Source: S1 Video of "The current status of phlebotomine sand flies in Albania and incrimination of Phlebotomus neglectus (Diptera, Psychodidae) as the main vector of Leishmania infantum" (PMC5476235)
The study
The authors trapped sand flies at sites across Albania, identified the species, and searched females for Leishmania, the protozoan that causes visceral leishmaniasis, using PCR on pooled flies and, in a later survey, microscopy of dissected flies.

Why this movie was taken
It belongs to the dissection survey of September 2011 in Lezhë district, northern Albania, at sites with high incidence of human visceral leishmaniasis. Females caught overnight in CDC light traps were briefly chilled in a freezer, kept in sterile phosphate-buffered saline with gentamicin, 5-fluorocytosine and a little baby shampoo, and dissected. The fly filmed is a wild-caught Phlebotomus neglectus. The images look like plain transmitted light with no fluorescent marker; no stain is mentioned. It is a single panel, and the field of view differs between the first and last frames. No labels, scale bar or clock are visible in those frames; magnification, frame interval and real duration are not stated. Many frames in the file are repeats.

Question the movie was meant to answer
Are Leishmania parasites visible in the dissected fly, and if so, where are they and what do they look like and do?

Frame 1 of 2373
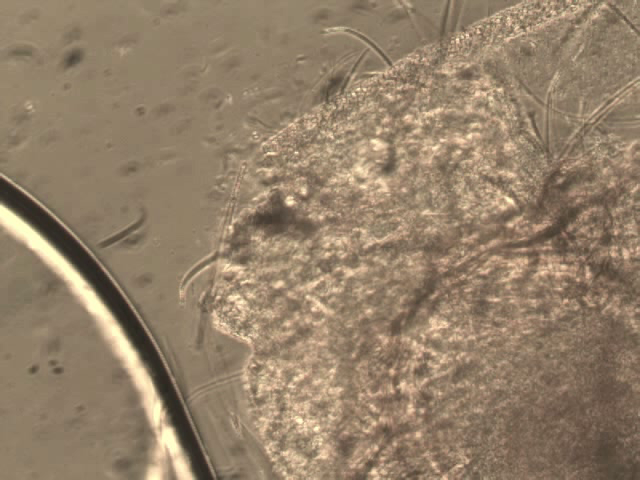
The system is a female sand fly, *Phlebotomus neglectus*, and possibly the *Leishmania* living in her gut. From other work, an infected blood meal delivers amastigotes, which become flagellated promastigotes in the midgut. They multiply there, escape the peritrophic matrix as the blood is digested, attach to the gut wall, and move forward to the stomodeal valve, where infective forms collect for the next bite. The dissection asks whether this wild fly carries such flagellates, where they sit, and whether they move. Location matters because survivors of a digested meal near the valve imply an established infection, while parasites within fresh blood do not.

At this point the fly is opened or torn body tissue in saline. A thin cuticle bearing curved, hollow-looking bristles and a finely textured surface bounds a dense, granular mass, probably fat body and other soft tissue. The dark branching strands inside could be tracheae, muscle or folded cuticle, and I cannot identify the gut or the body region with confidence. Detached bristles and small particles lie in the surrounding fluid, near what is probably an air bubble. No parasite is recognisable: the dark rod beside the bubble is far too large for a promastigote and could be debris or dirt in the optics, and a single frame cannot show motility.

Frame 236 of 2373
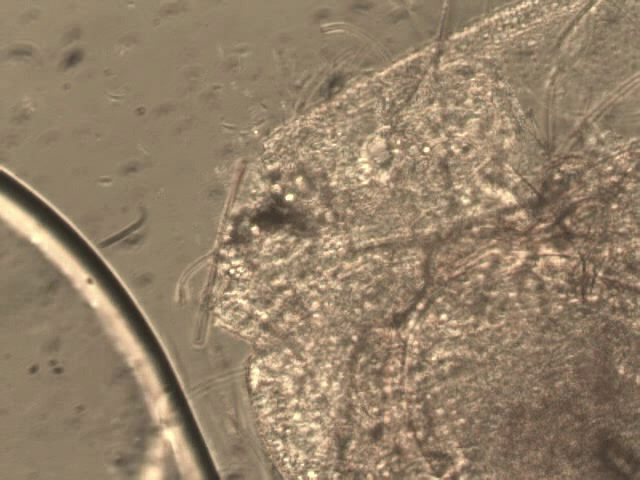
The fly's tissue shows no contraction or peristalsis, but small things at its edge are already changing before the focus moves. During the steady early part, the bristles and most of the granular mass hold still while slender flecks in the saline near the cuticle and small bright bodies beside the edge bristle change arrangement. Swimming cells would do this, and so would slow drift of the fluid or Brownian motion.

The late change is a shift of focus to another depth, since the bristles and bubble hold their positions while their sharpness changes. The new plane shows more of the anatomy. The dark strands now look like thin-walled tubes that fork from a common junction and spread through the granular mass. This favours tracheae, the air tubes that supply oxygen to insect tissues, over the muscle or folded cuticle I also considered. Bright rounded inclusions among the granules fit lipid droplets in fat body, though small trapped bubbles are possible.

More short, slender, curved flecks come into view just outside the cuticle. They are much smaller than the bristles and could be free flagellates, but equally fine debris or bacteria. The gut is still not identifiable, so infection and its location remain open.

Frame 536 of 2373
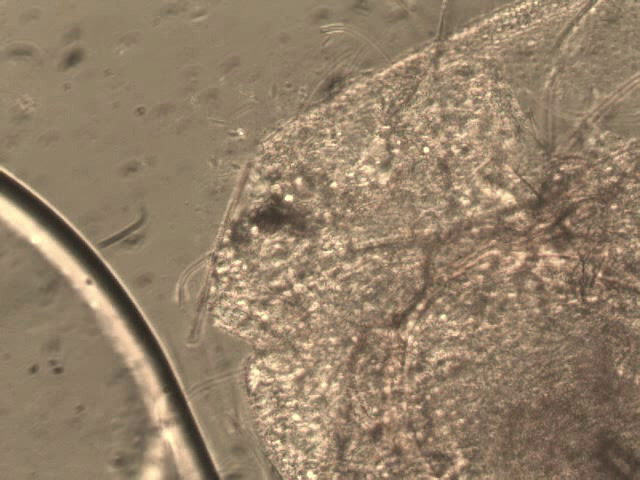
The first region inside the fly's torn tissue to stand out as active is the cluster of small bright bodies beside the edge bristle, while the larger anatomy stays still. The tracheal branches and bubble hold position and similar sharpness, so refocusing explains this interval less well than the last. The bright bodies keep changing their arrangement and brightness. Motile flagellates among the loosened tissue could jostle them, but so could Brownian motion or droplets leaking from damaged fat body.

In the saline outside the cuticle, several slender flecks have left their earlier places and others have appeared. They share a weak, slow creep, so part of the change is drift, yet the pattern of flecks breaks up within about fifty frames, before the creep has carried them far. That modestly favours swimming promastigotes. The dark specks that never move are probably dirt in the optics and say nothing about the fluid. No flagellum or beat is resolved.

The edge bristle tilts slightly near the end, probably as soft tissue settles or fluid shifts. With no gut identified, infection and its site remain unproven.

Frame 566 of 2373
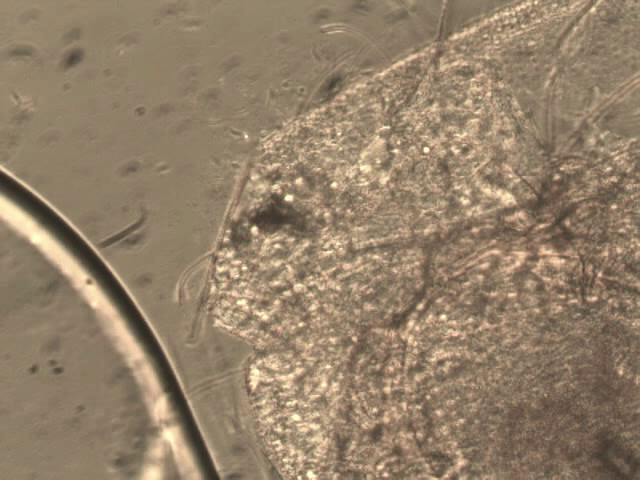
Most of the fly's own tissue is inert over this short interval. The tracheal branches, most of the granular mass and the bristles hold their places, and the edge bristle shows hardly any further tilt, so its earlier movement was probably passive settling. The cluster of bright bodies beside it still rearranges, so something continues to jostle those droplets.

The other activity is in the saline close to the cuticle, where slender flecks keep rearranging. Those beside the upper margin shift or fade, a pale fleck appears farther out in the fluid, and a blurred one near the far edge becomes a crisper, elongated shape. Focus on the tissue is steady and the common creep is too slow to reorder the flecks this quickly, so bulk flow or refocusing explains this less well. That modestly strengthens the case for small motile cells, probably promastigotes released by the dissection, which swim by pulling with an anterior flagellum in other preparations. Motile bacteria or tumbling debris remain possible, since I cannot follow one fleck continuously or see a flagellum. Their origin in the gut is still unshown.

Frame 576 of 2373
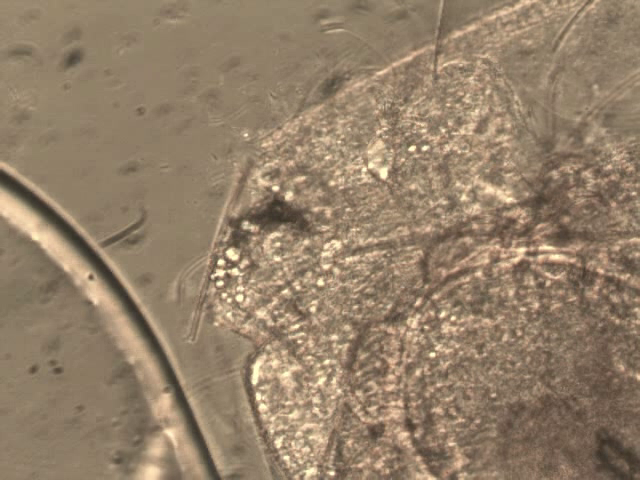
The fly's tissue does not move here. The focus steps to another depth, and deeper or shallower layers of the same inert mass become readable while the bristles keep their places.

Beside the edge bristle, the granules sharpen into a cluster of smooth, highly refractile spheres of mixed size. This is what lipid droplets in torn fat body, the insect's energy store, would look like, and they are too round and too varied to be promastigotes. Focus alone changes their brightness and apparent arrangement, so nothing in this interval shows them moving. It does not explain away their earlier rearrangement, which happened while the surrounding tissue stayed in steady focus, so small droplets jostled by Brownian motion or by motile cells remain possible.

Farther inside, a smooth, curved double contour now borders a darker granular region. Part of what I called a tracheal branch may therefore be the wall of a rounded organ, possibly distended gut, although an ovary or folded body wall is also possible.

Some flecks in the saline fade, but the refocusing makes this no test of swimming. No parasite is identifiable within the tissue.

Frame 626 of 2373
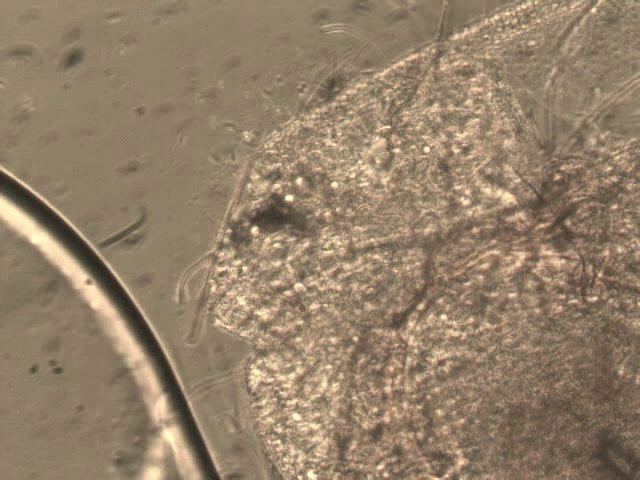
The fly's tissue remains inert, and a gradual return of focus separates two layers of its anatomy. The rounded double contour fades as the dark forked strand sharpens across it, so these look like separate structures and my suggestion that they might be the same one is weakened. Tracheae running over a rounded organ would fit the fly's air supply reaching gut or ovary, both heavily tracheated in insects, but the organ is still unidentified.

The refractile spheres beside the edge bristle hold still for the short time the focus rests on them, then blur in place without streaming, as lipid droplets passing out of focus would. If something jostled the smaller bodies there earlier, it does not visibly move these larger spheres.

Small pale flecks change and reappear in the saline beside the upper cuticle. Refocusing alone could reveal many of them, so this interval does not help to separate swimming promastigotes from passive drift.

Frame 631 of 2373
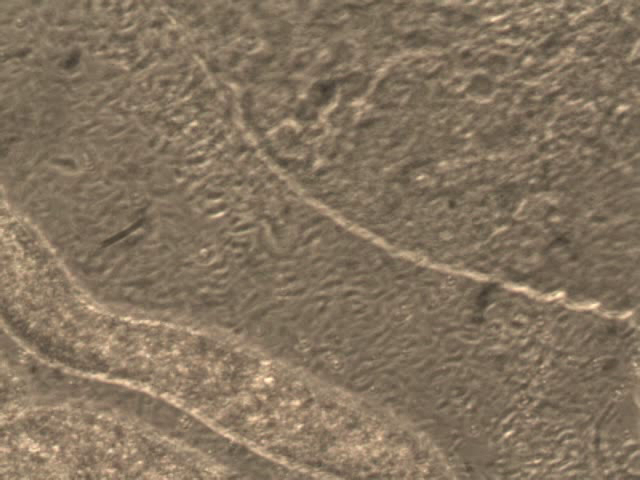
The recording cuts to another part of the preparation, so nothing here is the earlier tissue changing. The fly's soft internal organs now fill the view, with no bristled cuticle. A granular, thin-walled tube runs beside a second similar one. Their dense, even contents suggest Malpighian tubules, the excretory tubes that join the gut at the midgut-hindgut junction, although a stretch of gut is possible.

Alongside lies a broad, finely textured sheet or sac crossed by a bright, partly scalloped line, probably a gut wall or fold, with circular muscle perhaps causing the scalloping. Many short, wavy, slender contours crowd the area between line and tubule. Packed promastigotes could look like this, but so could a wrinkled epithelium, and one frame of this field cannot show swimming.

The dark rod and one dark speck keep their places across the cut, so they belong to the optics and are not objects in the preparation.

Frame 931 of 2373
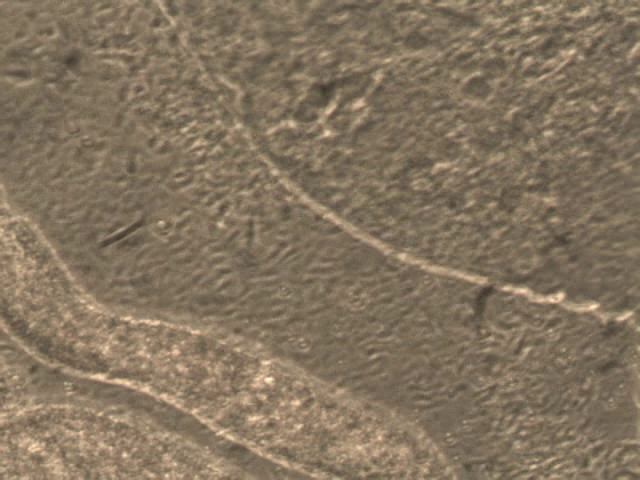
The fly's organs lie inert, while the slender contours between the bright line and the tubule keep rearranging, as a dense crowd of motile cells would. An earlier wavy cluster beside the line breaks up, and new short, thin shapes keep appearing at other angles. The fluid is also moving: bodies and small round particles share a slow creep along the channel, roughly parallel to line and tubule, covering about one tubule width over the interval. The creep does not account for the rearrangement, because even after following it the pattern is largely lost within a few tens of frames, while the tubule's granules hold position and sharpness. A wrinkled epithelium should keep its folds, so that earlier alternative now looks unlikely for much of this texture. The texture across the line also changes, but much more slowly.

The bodies are probably *Leishmania* promastigotes: they are slender, numerous and, judged against the likely Malpighian tubule, of plausible size. Their independent reshuffling within the drift fits individual swimming better than flow alone. No flagellum is resolved, though, and other flagellates or motile bacteria remain possible.

The bright line bends only slightly at its upper end, without a travelling contraction. If it is gut wall, the crowd could lie within the lumen or have spilled out during dissection; the tubule suggests hindgut proximity, but dissection can displace organs.

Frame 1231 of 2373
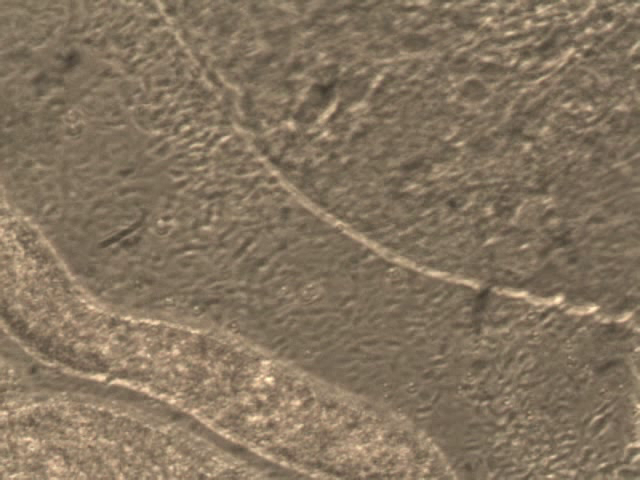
The slender bodies keep changing places beside inert organs while the slow creep of the fluid continues unchanged. Small rounded granule clusters between the bright line and the likely Malpighian tubule move steadily the same way, roughly parallel to the line, as weak flow or settling of the preparation would carry them. The slender contours reshuffle much faster than that drift and at varied angles, including a brief fan of aligned bodies beside the upper line, so active movement, probably of *Leishmania* promastigotes, remains the best explanation.

The crowd is uneven. It stays dense beside the upper line and past the tubule's far end, while the middle becomes smoother. Promastigotes can cluster or attach by their flagella in other preparations, but here crowding by tissue or different depths could do the same.

The line's upper stretch kinks and shifts irregularly while its scalloped end holds. With no travelling contraction, nearby cells or fluid probably nudge a slack membrane. Flagella and gut region remain unresolved.

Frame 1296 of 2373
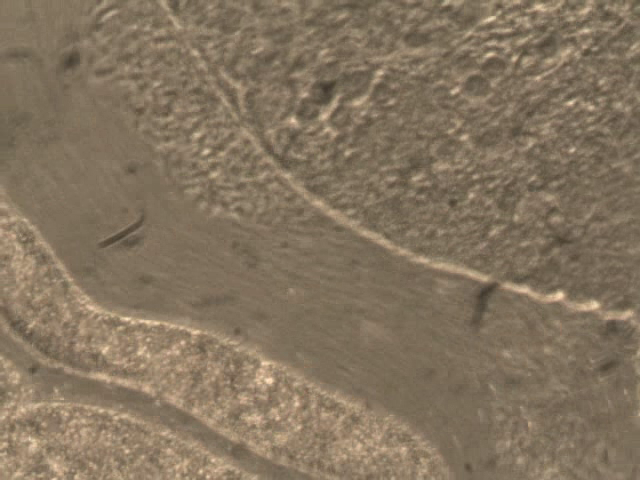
Fluid now rushes through the gap between the fly's organs, carrying or blurring the free slender bodies, while the tubule and bright line hold their shape. A brief refocus just before this showed crisp, thin bodies lying at many angles, which fits promastigotes better than wrinkled epithelium. The gap then turns smooth, with fine streaks following its walls, as cells moving far within one exposure would appear. Without a contraction in either wall, pressure on the coverslip is a likelier cause than peristalsis. This common motion is flow, not swimming, and its direction cannot be read.

The flow sorts the crowd. Loose bodies occupied an open channel along the tubule's outer surface, which favours spillage into saline over a closed gut lumen. A pebbly band beside the upper line stays put with a sharp edge. It could be parasites attached by their flagella or held behind a membrane, but fixed tissue is equally possible, so I may have counted some tissue texture as parasites there.

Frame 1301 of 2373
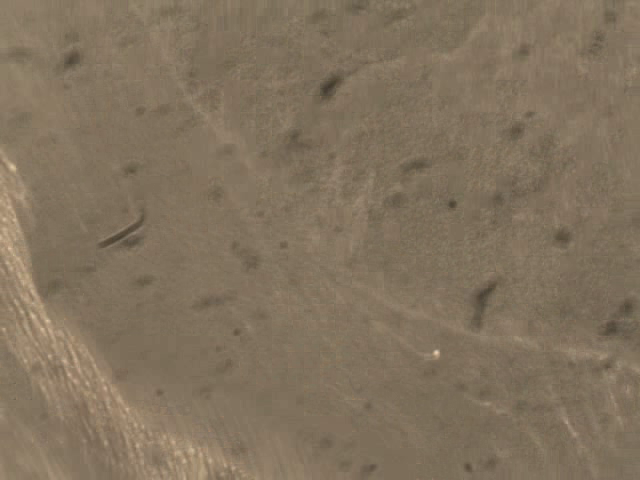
The whole preparation is now sliding across the field, so this interval shows displacement of the fly's organs and no parasite behaviour. The likely Malpighian tubule has shifted and its granules are drawn into parallel streaks, as they would be if it moved during the exposure. The membrane-like bright line fades to a ghost, and the pebbly band beside it disappears. The rod and many dark specks stay sharp and in place, marking them as dirt in the optics. A stage move or push on the coverslip is the probable cause; a contracting organ would not sweep everything away together. The streaks could suggest muscle fibres, but the same tubule was granular moments before.

This sweep differs from the flow just before it. Then the free bodies streaked while the tubule and line stayed sharp and almost in place, so fluid was moving past the organs; now the organs move too. One disturbance of the slide could have caused both, first driving fluid through the gap and then shifting everything.

A bright bead with a thin tail appears in the fluid, but a smeared droplet would look the same, so I do not count it as a flagellate.

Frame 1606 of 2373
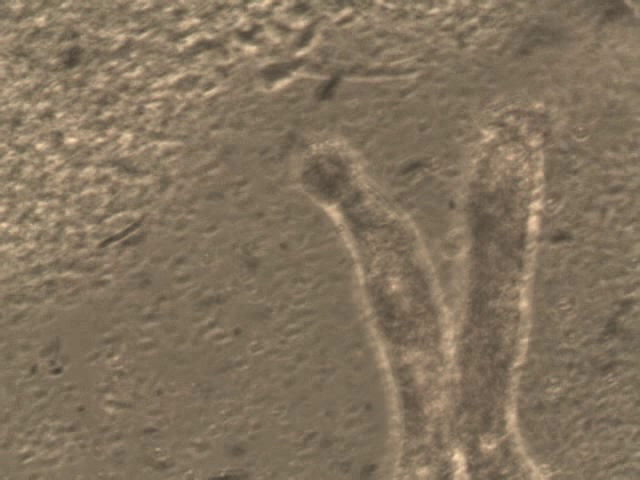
Slender bodies lie free in the fluid around the fly's organs, probably *Leishmania* promastigotes spilled from a torn gut. The preparation comes to rest about two tubule widths from where it was, with the same bright line in view, and it now shows the blunt free end of a likely Malpighian tubule with a dense crowd beyond it. In the gap the bodies blur into streaks while tubule and line stay sharp, reappear at many angles, then streak again. Fluid is therefore being driven past the organs in bursts, probably by handling of the slide, and the bodies are loose in it. Similar texture on both sides of the line argues against a crowd sealed within one intact lumen.

The view then moves to two granular, thin-walled tubes converging at one base. Paired Malpighian tubules on a common duct would look like this, though I cannot tell blind tips from torn ends. They start leaning close together; then one swings away, its tip smeared by the motion, and stops upright. Neither shortens, so the current probably bent it passively. As streaking stops, small elongated bodies appear across the previously smooth fluid and the edge of a dense mass loosens, which fits slackening flow making them visible again, with swimming possible too. Flagella remain unresolved, and nearness to tubules does not prove hindgut infection.

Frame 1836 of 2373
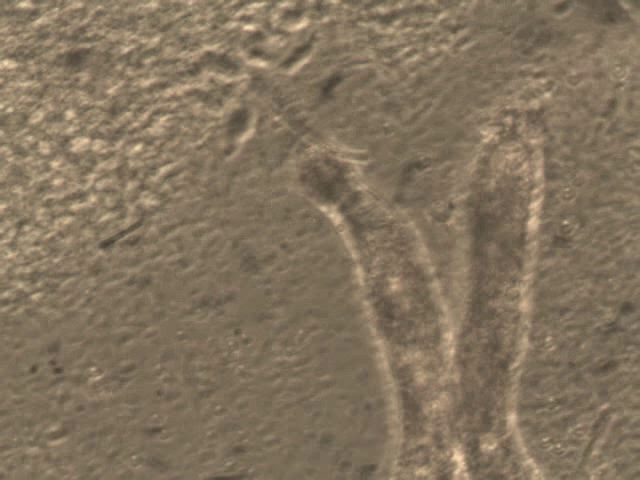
The slender bodies, still probably *Leishmania* promastigotes, keep changing places in the saline while the two tubules stay inert. They ride a slow circulation: those on the outer side of one tubule creep toward its tip, those beyond the tips creep across toward the crowd, and those in the smoother zone beside the other tubule creep back toward the base. After allowing for this drift, the sparse bodies still reshuffle within a few tens of frames, which favours individual swimming. The dense crowd reshuffles more slowly and keeps its diagonal edge, which advances only slightly; packed cells hinder one another, though greater depth or stickiness could also slow the change. The smoother zone holds about the same amount of texture throughout, so I see no clear spread of cells out of the crowd.

A long filament beside a dark swollen body is carried by the creep. It bends, pivots gradually and slides until its free end lies at the tip of one tubule, without beating. The dark body first looks like its end but later lies apart from it, so they may be separate objects. At nearly twice a tubule's width the filament is far too long for a promastigote; a detached hair or torn trachea is likelier, and its partly double contour suits a hollow structure.

The crowd lies outside the tubules, but flagella and the source organ remain unresolved.

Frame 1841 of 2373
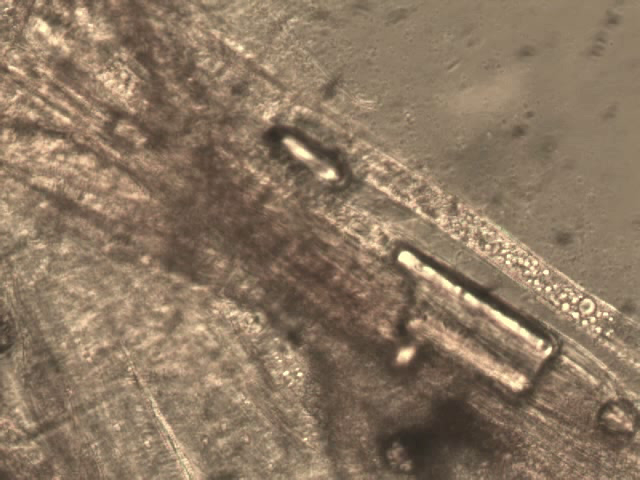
The recording cuts to another part of the dissected fly, so the new anatomy is not a change in the two tubules or the crowd around them. A thick bundle of parallel, partly pigmented strands crosses the field, fanning out at one side and narrowing toward the other. Muscle converging on a hardened cuticular part would look like this, as in the head, and a gut wall with longitudinal muscle is also possible; I cannot choose between them from this view. Elongated, dark-edged pockets lie along it. Gas trapped in a narrow channel would look like this, and the flat ends suggest that firm walls confine it. A cuticular canal, gut, a large trachea or folded tissue could supply the channel, and dissection could have let the air in.

Beside the bundle, a slender tube holds refractile spheres of mixed size. A Malpighian tubule with storage granules would fit, though a gland or an appendage is possible. Fat body is therefore not the only plausible source of the spheres I earlier called lipid droplets.

The saline here is mostly clear, with only a few tiny slender flecks, so the putative *Leishmania* crowd is not spread evenly through the preparation. The brief view cannot test swimming, and no stomodeal valve is identifiable.

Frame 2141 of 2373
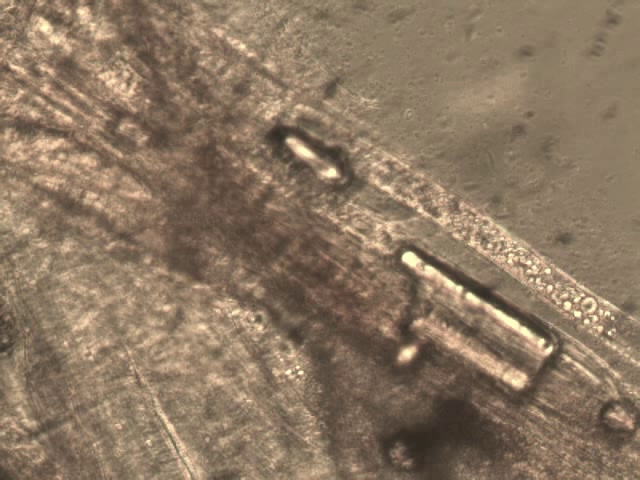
The fly's organs stay inert through this longer view. The strand bundle and sphere-filled tubule shift together only very slightly, with no contraction, and the elongated pockets keep their length and flat ends. Peristalsis would squeeze gas in a living gut, so either the walls are no longer contracting or this channel is not muscular gut. The spheres keep their arrangement along the tubule, which fits stored granules held within its cells better than contents being carried along a lumen.

The saline holds more than I credited: tiny slender flecks appear across it, thickest beside the bundle's margin, and their positions and angles differ through the interval while the dark optical specks stay fixed. A weak common creep carries them, but much too slowly to account for all of the change. A small tuft of fine curved lines at that margin keeps its place and general form, so it is probably hairs and not a group of cells. Sparse *Leishmania* promastigotes swimming out from the denser area would probably look like this in the saline, but Brownian motion or bacteria could too. No flagellum is resolved, and I still cannot place them inside a gut segment or at the stomodeal valve.

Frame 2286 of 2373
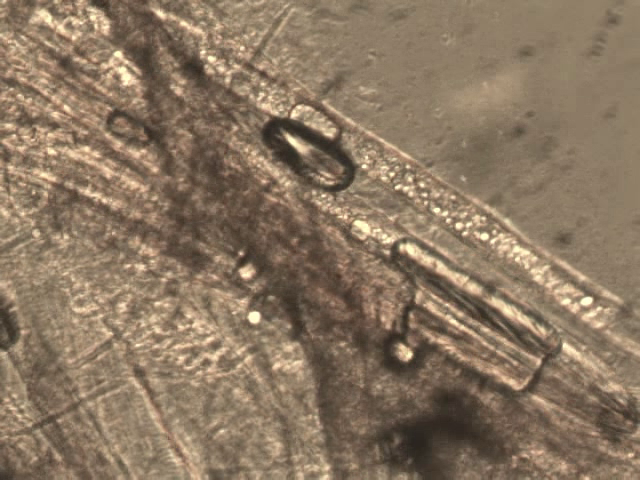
The fly's organs remain inert while the focus passes one way, returns, then moves through another layer of the same tissue, so the new detail is depth rather than activity. Long parallel strands now show across the flat-ended pocket, whose ends stay put. Muscle, folded wall or cuticular ridges lying over or under trapped gas would look like this, and no strand shortens. A thin, continuous contour also appears on the saline side of the sphere-filled tubule, perhaps a sheath or the edge of a larger wall around it. The spheres sharpen, then brighten and smear in place, as refractile storage granules would.

Below the pigmented band, a patch of short, wavy contours and small rounded outlines comes into view. It resembles the crowd in the earlier field and could be packed *Leishmania* promastigotes, but folded epithelium or a layer of the fly's own cells is equally possible without a steady focus to test motion. The curved tuft at the margin gives way to straight, hair-like strands with refocusing, which agrees with its being hairs of the fly.

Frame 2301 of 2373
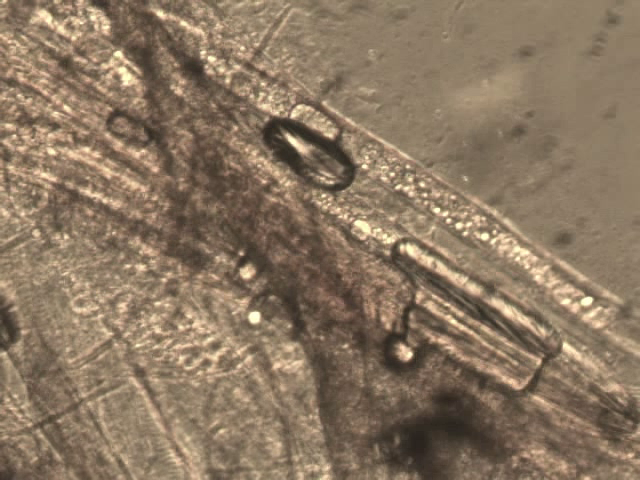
The fly's organs are inert, and so is the patch of short, wavy contours below the pigmented band. Focus dips and then returns almost to its starting plane, so the two ends can be compared. The patch regains the same loops, oval outlines and wavy lines in the same places, as closely as the gas pocket, the strands across it and the spheres in the tubule do. In the earlier fields the free slender bodies largely lost their pattern over a similar number of frames. The patch is therefore probably fixed tissue, such as folded epithelium or a layer of the fly's own cells, and not a crowd of swimming *Leishmania*, although cells packed too tightly to move, or a very short real interval, cannot be excluded.

In the clear strip between pocket and tubule, a thin curved contour looks different at the intermediate focus and then returns to its former shape, so it too is structure seen at another depth. Only the faint texture in the open saline differs slightly between the two ends. This interval adds no evidence for parasites inside the tissue.

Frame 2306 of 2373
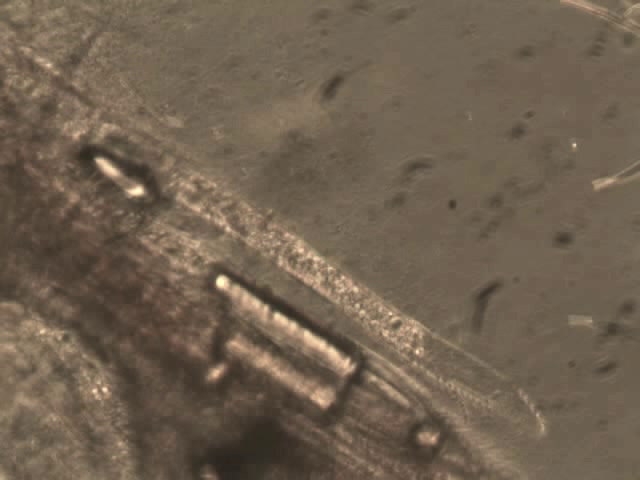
The fly's tissue is inert here. It moves across the field as one piece within a couple of frames and changes focus, so this is a stage move or a cut. The two gas pockets keep their spacing, tilt and approximate length while the optical specks stay put, which rules out contraction or peristalsis.

The shift reveals more anatomy. The sphere-filled tubule's granules stop abruptly, but its thin clear outline continues past them and curves toward an end. This fits a Malpighian tubule or gland whose last stretch is empty or drained by tearing, or a separate sheath around it; an appendage with a clear cuticular tip would look the same. The bright edge of the flat-ended pocket is now finely and regularly beaded, as circular muscle, tracheal ridges or cuticular pleats pressing on trapped gas would look; all remain possible.

The patch of short, wavy contours has largely left the field and focus. The larger dark curved bodies keep their places as the tissue moves, so they are dirt in the optics, while the pale hollow fragments newly in view are probably detached bristles or scales in the saline. No parasite can be recognised in this brief view.

